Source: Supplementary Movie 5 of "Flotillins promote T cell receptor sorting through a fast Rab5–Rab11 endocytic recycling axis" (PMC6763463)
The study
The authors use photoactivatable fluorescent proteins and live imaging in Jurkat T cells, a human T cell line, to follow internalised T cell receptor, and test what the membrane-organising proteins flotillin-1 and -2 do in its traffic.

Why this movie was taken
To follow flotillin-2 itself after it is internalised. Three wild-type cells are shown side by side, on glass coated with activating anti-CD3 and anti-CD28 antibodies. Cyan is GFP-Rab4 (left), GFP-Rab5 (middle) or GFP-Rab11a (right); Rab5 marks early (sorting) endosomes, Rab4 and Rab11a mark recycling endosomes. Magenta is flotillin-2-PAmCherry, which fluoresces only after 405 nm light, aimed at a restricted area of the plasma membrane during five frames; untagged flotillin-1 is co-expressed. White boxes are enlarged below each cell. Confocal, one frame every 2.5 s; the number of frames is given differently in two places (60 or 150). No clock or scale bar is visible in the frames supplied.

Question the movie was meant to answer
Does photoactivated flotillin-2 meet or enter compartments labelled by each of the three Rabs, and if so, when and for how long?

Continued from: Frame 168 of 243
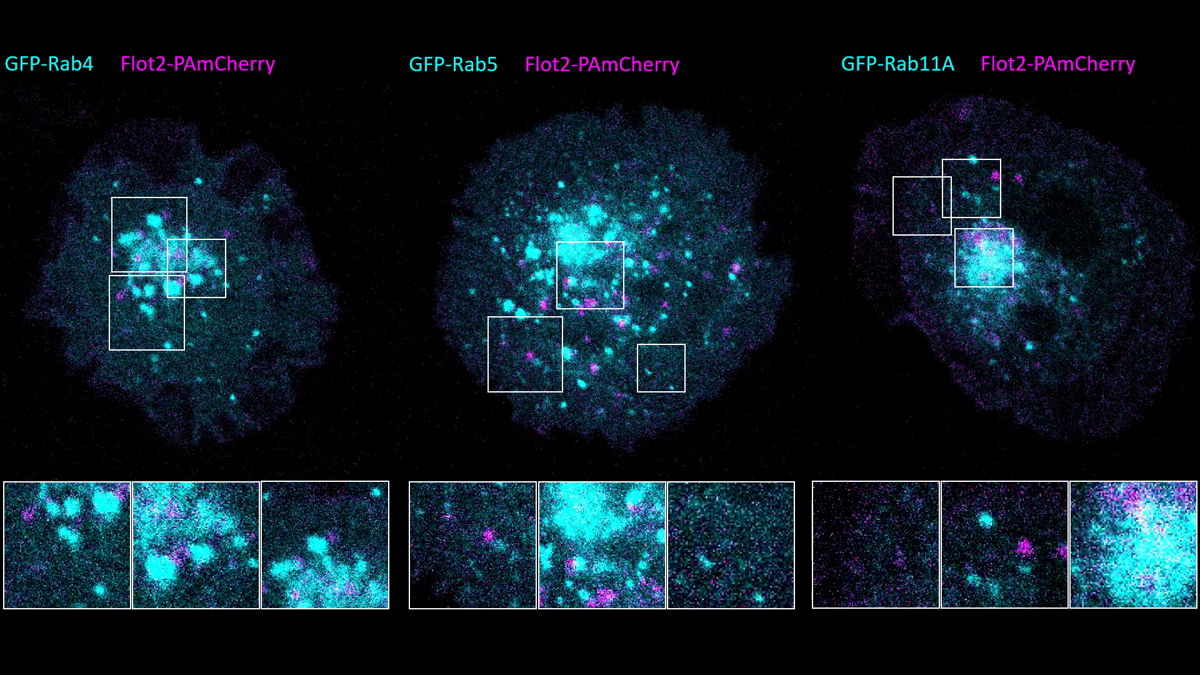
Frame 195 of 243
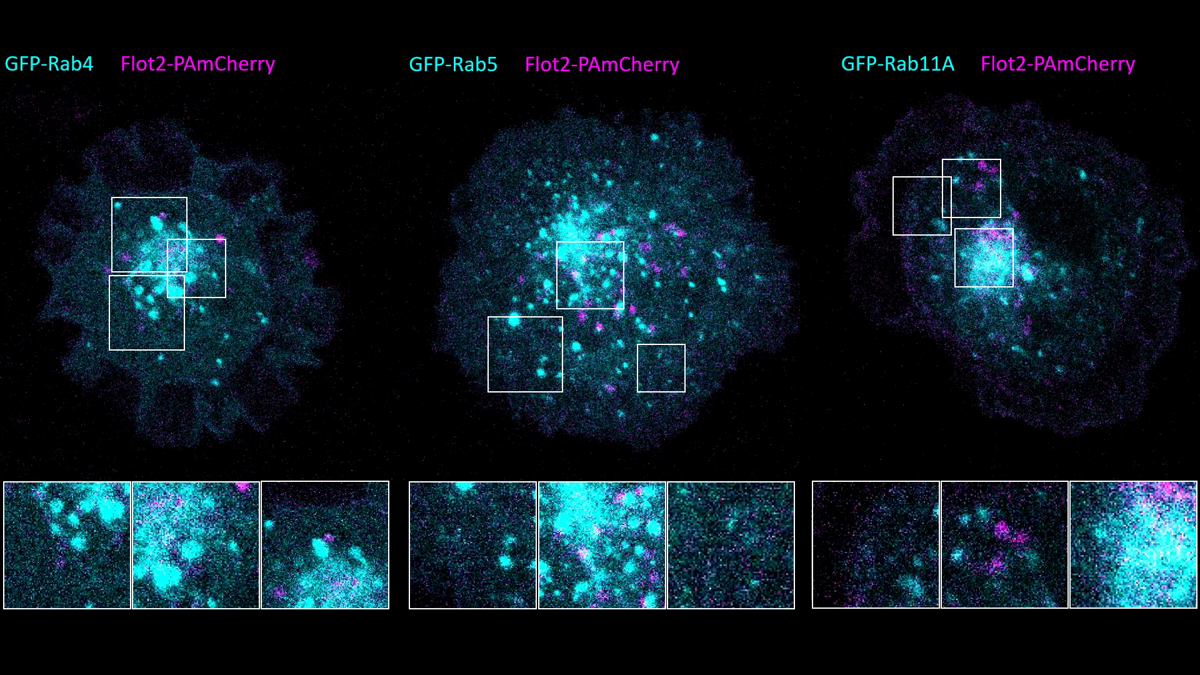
Flotillin-2's clearest Rab5 contacts shift inward during this interval. The outlying vesicle that also carries Rab5 keeps both signals until 177, about nine views or 20 s in all, then fades from view. Other peripheral flotillin-2 spots stay separate from Rab5 and have mostly left by mid-interval. From about 183 flotillin-2 overlaps Rab5 beside the central cluster in every view. This fits flotillin-2 vesicles meeting sorting endosomes deeper in the cell, though crowding means these may not be the same endosomes each time.

In the Rab11a cell, one flotillin-2 vesicle stays outside the cluster throughout, close to small Rab11a carriers but distinct from them. Late on, more flotillin-2 spots leave the cluster's near margin, where one was bright at 186, and move out toward it. Flotillin-2 therefore also travels away from the recycling compartment, perhaps in outward carriers, but no Rab11a is clearly seen on them. Flotillin-2 at the cluster itself now sits mainly along its near edge.

In the Rab4 cell, the brightest flotillin-2 vesicle stays clear of Rab4. Another reaches the flank of a Rab4 endosome at 189, overlaps it, and in the last view is at its tip.

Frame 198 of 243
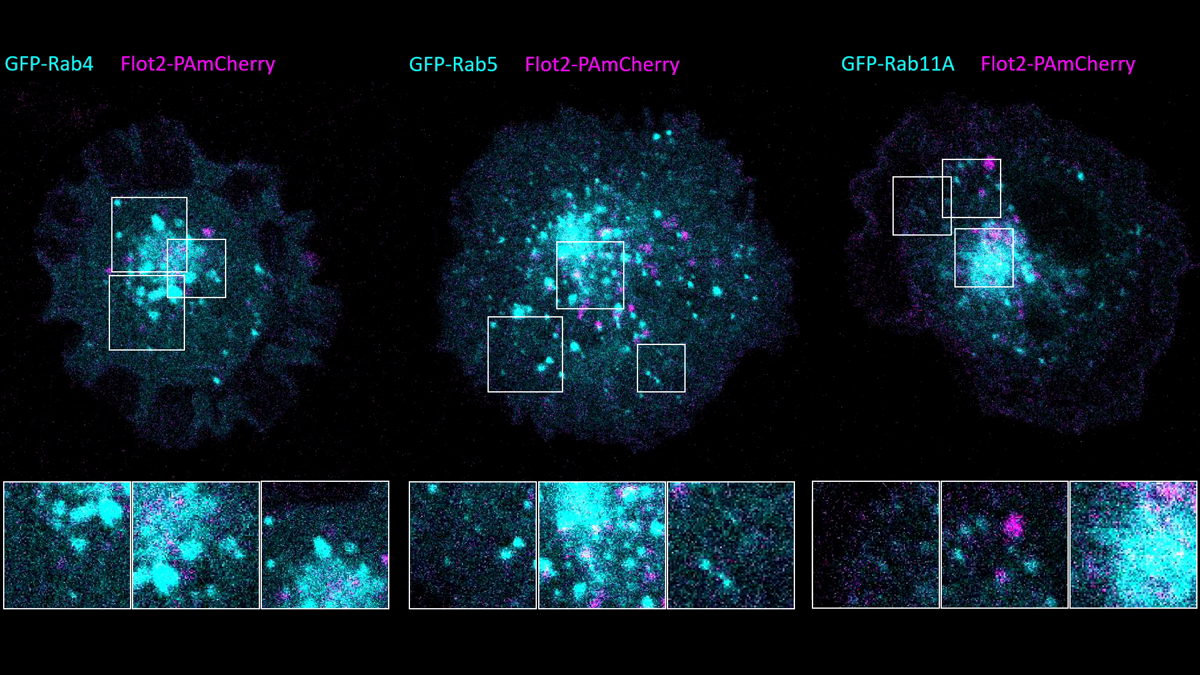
Flotillin-2 vesicles outside the Rab11a cluster now appear to come together with each other rather than with Rab11a. Two neighbouring spots are replaced by one compact body about as bright as the two combined, with a smaller separate spot remaining, while the small Rab11a carriers nearby stay distinct. The matching brightness favours clustering or fusion over a vesicle moving into focus, but two vesicles overlapping below the resolution limit would add up in the same way.

In the Rab5 cell, an overlap at the margin of the central cluster keeps nearly the same place, so this one, at least, is probably the same endosome as before. Just beside it, flotillin-2 that had flanked a Rab5 endosome now partly overlaps it. Two small Rab5 endosomes appear near the activated edge without flotillin-2, so Rab5 contact still favours the cell interior.

In the Rab4 cell, flotillin-2 at the endosome's tip has dimmed and drawn away, ending a contact of only a few views. That suggests a passing touch, and cargo transfer could not be seen here in any case.

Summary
Activated Jurkat T cells internalise membrane and sort it through Rab5 early endosomes and Rab4 or Rab11a recycling endosomes. Flotillin-2 is nearly dark at frame 1 and is switched on in one sector per cell until about frame 20. It then behaves mainly as discrete vesicles that touch Rab endosomes, overlap them partly and leave. One peripheral Rab5 endosome kept contact from about 14 to 44 and was revisited until about 90. Rab4 contacts included two long ones (about 35–77 and 98–153). One vesicle near the Rab11a cluster ran outward (41–62), lingered, returned (98–120) and met a Rab11a carrier (135–147). Another Rab5-cell vesicle carried both signals from 153 to 177. The diffuse flotillin-2 fades in its sector while the far side gains signal. The total holds nearly steady to about 90, so lateral spread explains more of the early fading than bleaching. The file repeats each image about three times and freezes at 198, leaving 66 distinct images. At the stated 2.5 s this is about 160 s, close to the 60-frame description; times in seconds assume none was skipped.

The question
The movie answers this partly. Flotillin-2 meets Rab5 within about 10–15 s of the start, while activation is still under way. Contacts then recur, mostly on the flank, one for about 25 s. Near-complete coincidence with Rab5 is rarer: three views at 17–23, two at 129–132, and about nine views (20 s) at 153–177, the best candidate for a shared vesicle. Rab4 contacts lasted about 35 s and 45 s, mostly at edges, with one two-view coincidence (86–89). In the Rab11a cell, flotillin-2 overlaps the cluster throughout, but this signal appeared during activation, so it may mark resident flotillin-2. The one clear outlying coincidence lasted a single view (141) within a longer contact. Entry, as opposed to docking, is not demonstrated for any Rab. With one cell per Rab, differently placed activation and saturated Rab signal, preference between Rabs cannot be judged.

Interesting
1. Flotillin-2 keeps side-by-side contact with endosomes for tens of seconds, holding one flank (Rab5, 26–44) or moving around the endosome (Rab4, 98–153). This could reflect tethering, kiss-and-run exchange or a mobile membrane subdomain. In Jurkat cells flotillins stay on internalised vesicles as a long-lived mobile network [PMC5913236]. Confidence in the contacts is moderate to high, in the mechanism low. Fast super-resolution imaging with a luminal cargo, plus correlative electron microscopy, would separate these.

2. Flotillin-2 vesicles may remodel among themselves. A body splits twice (92–95 and 105–108), and two spots become one (195–198), each time with brightness roughly conserved. This fits fission and homotypic fusion, though clustering below the resolution limit would also add up. Confidence is moderate for fission, low for fusion. Two-colour flotillin-2 activated in separate regions would test mixing.

3. Flotillin-2 lights up in the Rab11a cluster in step with photoactivation (1–20), then stays at a similar share of the cell's signal. A resident pool caught by the light cone would explain this, and overexpressed flotillins associate with Rab11a recycling compartments in A431 cells [PMC4194039]. Very fast delivery is the alternative. Confidence is moderate that the overlap is real, low for its origin. Activating a sector far from the cluster, or blocking uptake first, would decide. Some vesicles also leave the cluster's margin outward (150–156, 186–192), so the exchange may run both ways.

